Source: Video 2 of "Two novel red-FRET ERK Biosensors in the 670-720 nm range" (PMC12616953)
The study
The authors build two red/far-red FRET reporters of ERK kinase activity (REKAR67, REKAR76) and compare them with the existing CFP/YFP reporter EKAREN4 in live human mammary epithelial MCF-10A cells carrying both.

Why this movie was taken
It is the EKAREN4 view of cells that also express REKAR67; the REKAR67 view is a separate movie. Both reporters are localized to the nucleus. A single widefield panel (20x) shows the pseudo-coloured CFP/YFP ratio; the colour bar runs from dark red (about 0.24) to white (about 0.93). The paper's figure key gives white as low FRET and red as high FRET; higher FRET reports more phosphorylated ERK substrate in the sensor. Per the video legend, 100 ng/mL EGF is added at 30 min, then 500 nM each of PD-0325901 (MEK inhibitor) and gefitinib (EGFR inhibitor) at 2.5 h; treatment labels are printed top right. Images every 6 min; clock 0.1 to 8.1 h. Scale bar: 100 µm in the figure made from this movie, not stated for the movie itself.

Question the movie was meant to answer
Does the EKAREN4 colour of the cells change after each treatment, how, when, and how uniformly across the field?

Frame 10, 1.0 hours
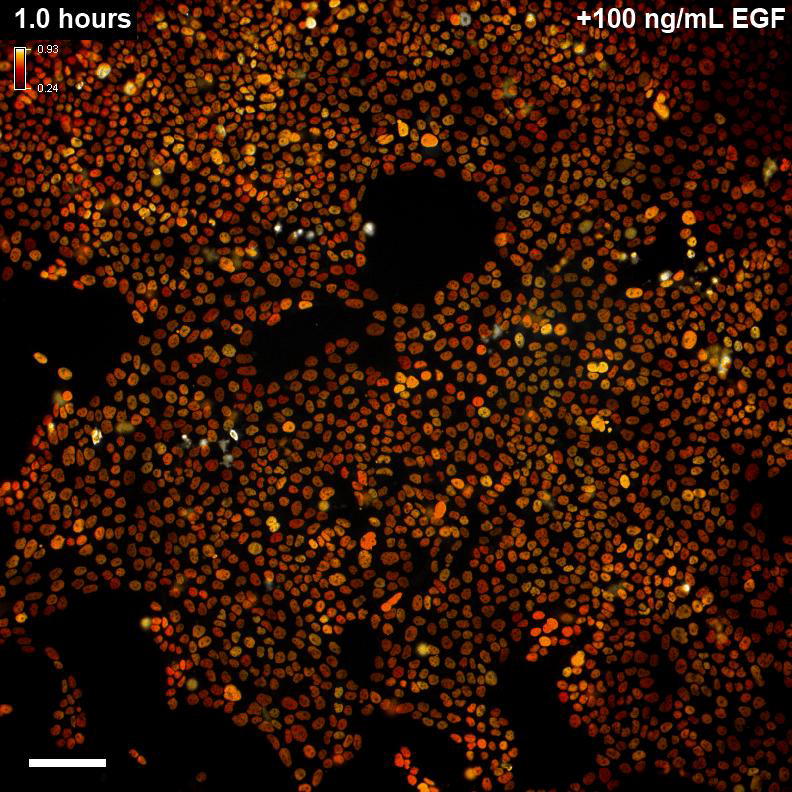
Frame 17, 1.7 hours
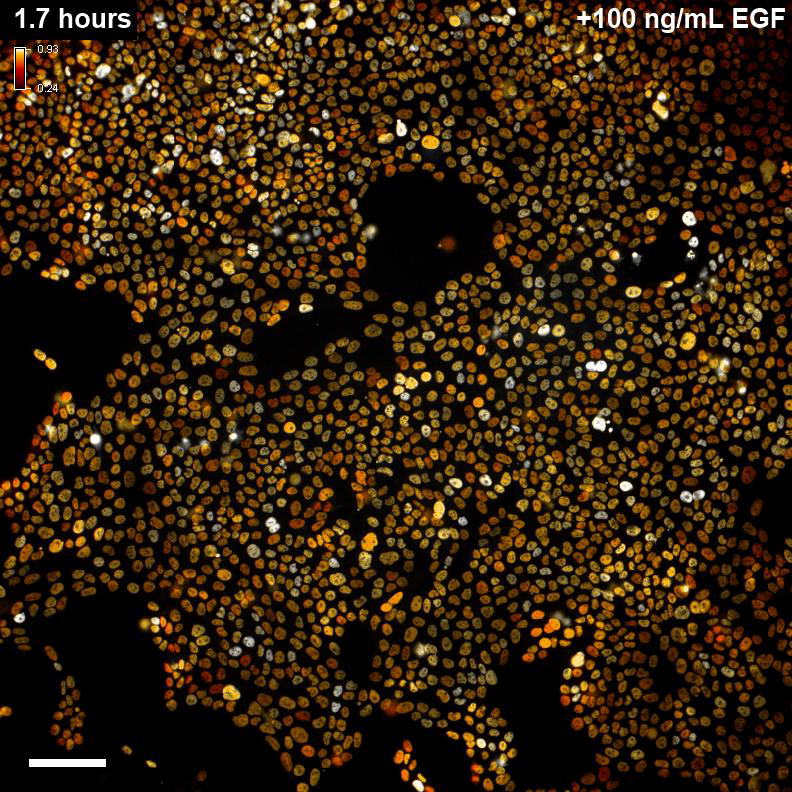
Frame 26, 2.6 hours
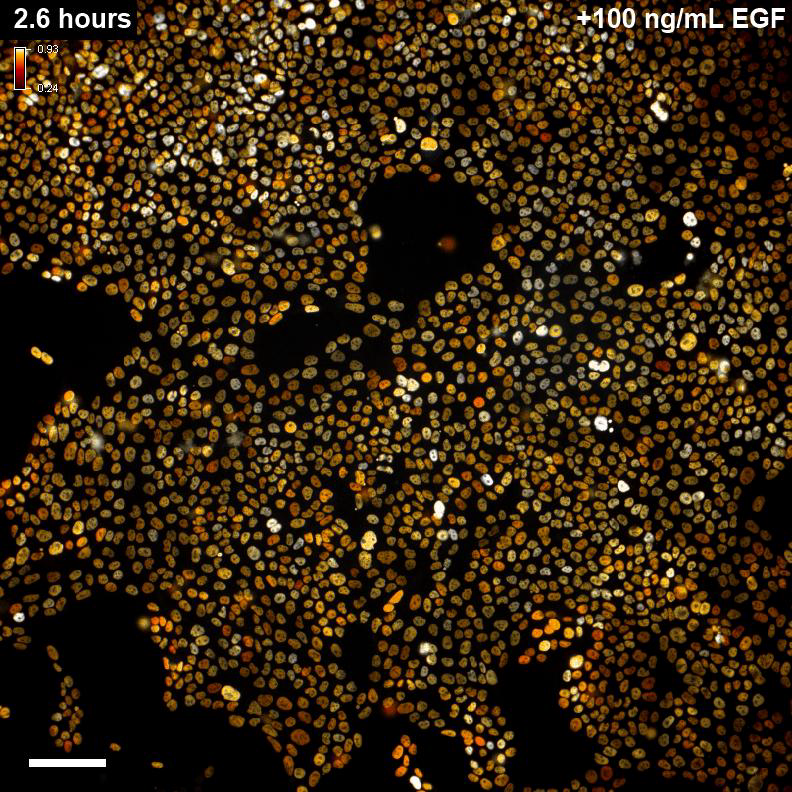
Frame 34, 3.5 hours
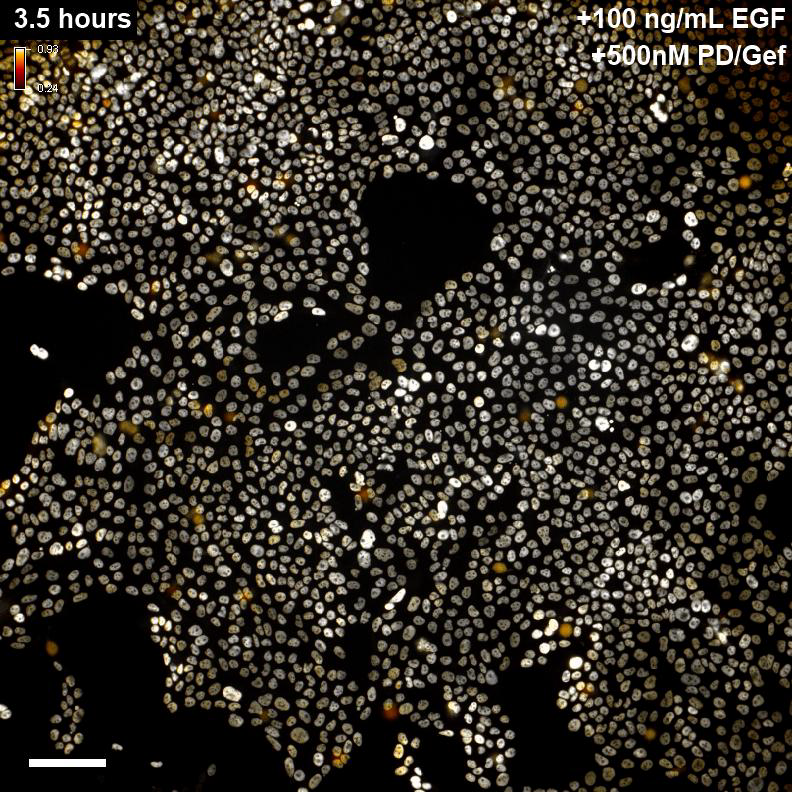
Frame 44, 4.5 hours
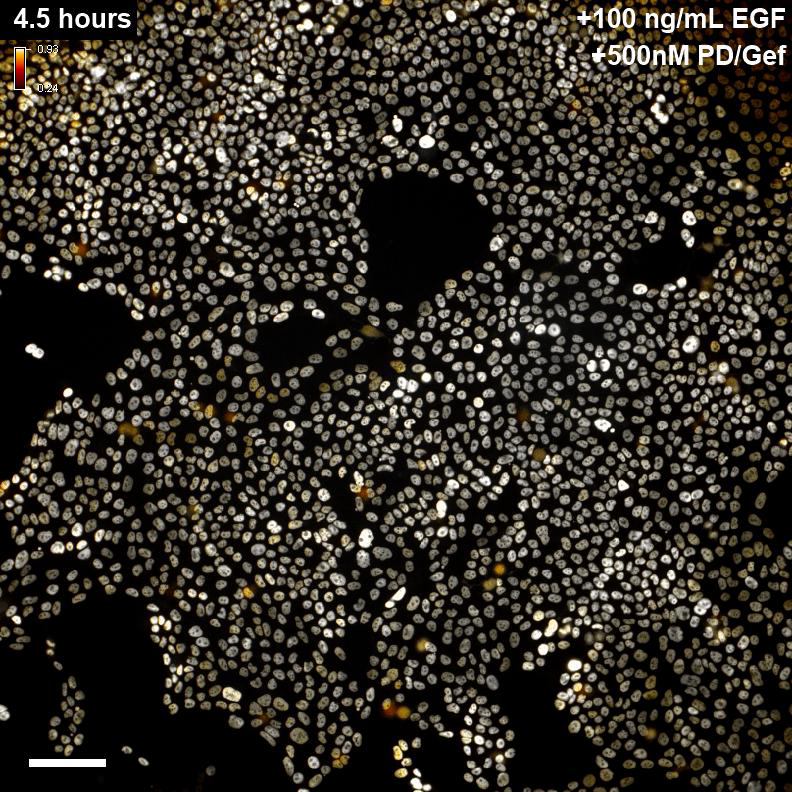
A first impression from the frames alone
Some apparent single-cell ERK pulses under EGF may be newly born sister nuclei, not adapted cells escaping feedback. The notes describe two neighbouring nuclei jumping from very low to high FRET at 2.3 h, and a few adjacent pairs rising together. Very low then high FRET in a close pair is also the pattern seen after division under the block. In the close-up, a very low-FRET blurred body at about 1.9-2.1 h is replaced by high-FRET nuclei at 2.3 h. Inference: part of the roughly 3% pulsing population could be cells leaving mitosis. The biological explanation would then change from feedback escape to division. Agreement with REKAR67 does not exclude this, because both sensors might respond to the same mitotic kinase.

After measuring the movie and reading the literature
A few apparent ERK pulses are newborn cells
The pair of nuclei that switched from low to high ERK signal at 2.3 h really are two cells just born from one division, but 28 of the 31 other-or-similar rises I could classify in that part of the movie came from ordinary nuclei that were not dividing.

What is missing first: no phospho-ERK stain, chromatin marker or CDK control exists here, so why newborn nuclei turn red is inferred. I also did not classify 21 tracks that begin already red, where daughters could be hidden.

The first reader suspected that some apparent ERK pulses under EGF are newborn sisters rather than adapted cells firing again. For the flagged pair this is right. A single round, diffuse body elongates and whitens at frame 18, splits into two white plates at frames 19-21, and becomes two red nuclei at frame 23 that fade within about half an hour. This is a division.

As a general account it fails. Of 2,823 tracked nuclei, 42 showed a sudden FRET rise. One hour of history shows 8 from 8 divisions, 28 continuous interphase nuclei and 6 unclear. In the named window, 3 were divisions and 28 were not; counting every orphan as a daughter gives 13 of 41. Dividing nuclei were larger and smoother beforehand as a group, but two divisions overlap the interphase range, and one interphase pulser may have been born more than 1.3 h earlier. Two other EKAREN4 fields show both kinds of event.

Why do daughters turn red? In absolute colour they are much redder under EGF (median index 0.43 and 0.34) than under MEK and EGFR block (1.37 and 1.51), and phospho-dead REKAR67 stayed flat in the two bright EGF divisions. This fits ERK phosphorylation lost in mitosis and returning in EGF. But measured against the population, the excursion is similar in both phases, and under EGF only 5 of 8 main-movie daughters were beyond the reddest tenth of random nuclei. Under block, 4 of 10 divisions still gave clearly orange daughters, with REKAR67 falling in all four. So I hold renewed ERK signalling at 0.55 and leave a MEK-independent part, or incomplete inhibition, open.

The passages and figures I read in the paper do not mention this (Fig. 3 unopened). Its track-length filter probably removes daughters from the plots (inference). The nearest known work is 'mitotic erasure' and reactivation of ERK in embryos (PMC7615346); what is left as new is the MCF-10A/EGF case and the share of rises it accounts for.

Practical message: 8 of 36 classified sudden rises were births, so candidates should be traced back for division before being called feedback escape. Colours saturate near white, one person classified, and the first reader's 33 nuclei were not supplied.

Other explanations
- Division explains most pulses: against it, 28 of 36 classified tracks and 28 of 31 in the window. Even with all orphan tracks counted as daughters the window has 13 of 41. Likelihood 0.05.
- MEK-independent phosphorylation, persistence of phosphorylated sensor, or incomplete inhibition gives part of the daughters' signal: live, 0.35. Under block, 4 of 10 main-movie divisions had clearly orange daughters (rows 0, 3, 4, 12) and REKAR67 fell in all 4 (1.46 to 0.63; 1.44 to 0.83; 1.35 to 0.53; 1.56 to 1.08). Over all 9 divisions readable in REKAR67, it fell in 6 and rose in 3.
- A mitotic kinase such as CDK1: untested. Red follows anaphase, which argues against CDK1 as the main source; partial contribution 0.2. EKAREN4 turns orange earlier, in the rounded prometaphase body, even under block while REKAR67 and T/A mostly stay near white; residual CDK1 sensitivity or a CFP/YFP artefact are both possible.
- Shape, focus, background or neighbour contamination: 0.15. T/A is a control for the red sensor only; there is no phospho-dead EKAREN4. Under block T/A changed by -0.22 to +0.27 in 6 readable divisions (-0.29 in a dim seventh), smaller than the four strong REKAR67 falls but not zero, and one T/A cell was orange before and after division (row 11; not measured).
- Interphase pulsing neighbours are older sisters, or local ERK spread: untested. 5 of 28 had a synchronous neighbour v 1.35 expected (300 draws, p=0.01).

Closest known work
- PMC7615346 (opened, passages), nearest: 'mitotic erasure'. Same: ERK activity falls just before mitosis, daughters begin low and reactivate over 5-45 min, sisters correlate, division adds signalling heterogeneity, and Cdk1 can confound ERK reporters. Differs: zebrafish/Drosophila embryos, translocation reporter, FGF. Left as new: only that MCF-10A daughters show a similar low-then-high sequence with FRET sensors in EGF, and that such daughters were 8 of 36 classified pulse-like rises.
- PMC12616953 (source; opened in part): does not discuss divisions in the passages read.
- PMC11308913 (search abstract only): apoptosis-induced ERK waves in MCF10A; relevant to synchronous neighbours.
- PMC5988836, PMC6220176 (search abstracts only): pulse-like ERK activity, as in the interphase majority.
My searches matched titles and abstracts only; no paper on ERK return in newborn MCF-10A cells appeared.

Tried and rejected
- Nuclear size as a division test: interphase pulsers are also small (61 v 54 px).
- Automatic division calls from texture <0.10: found only 2 of 8 visible divisions, so it cannot exclude divisions by itself; classes rest on montages judged by one eye.
- REKAR67 mother-to-daughter comparison under EGF: confounded by when the mother was read; used by eye only.
- Dim red readings (about V<20) and mis-hits (Video 6 EGF32, +0.17; EGF31 and EGF40 too dim) not used.
- The unfiltered inhibitor-phase list was full of caption, edge and dying cells.
- First segmentation of all five movies printed nothing and was rerun.
- Missing tests that cannot now be run (no calls left): classifying the 21 orphan tracks; a blind second scorer; a matched REKAR67 baseline just before mitosis.

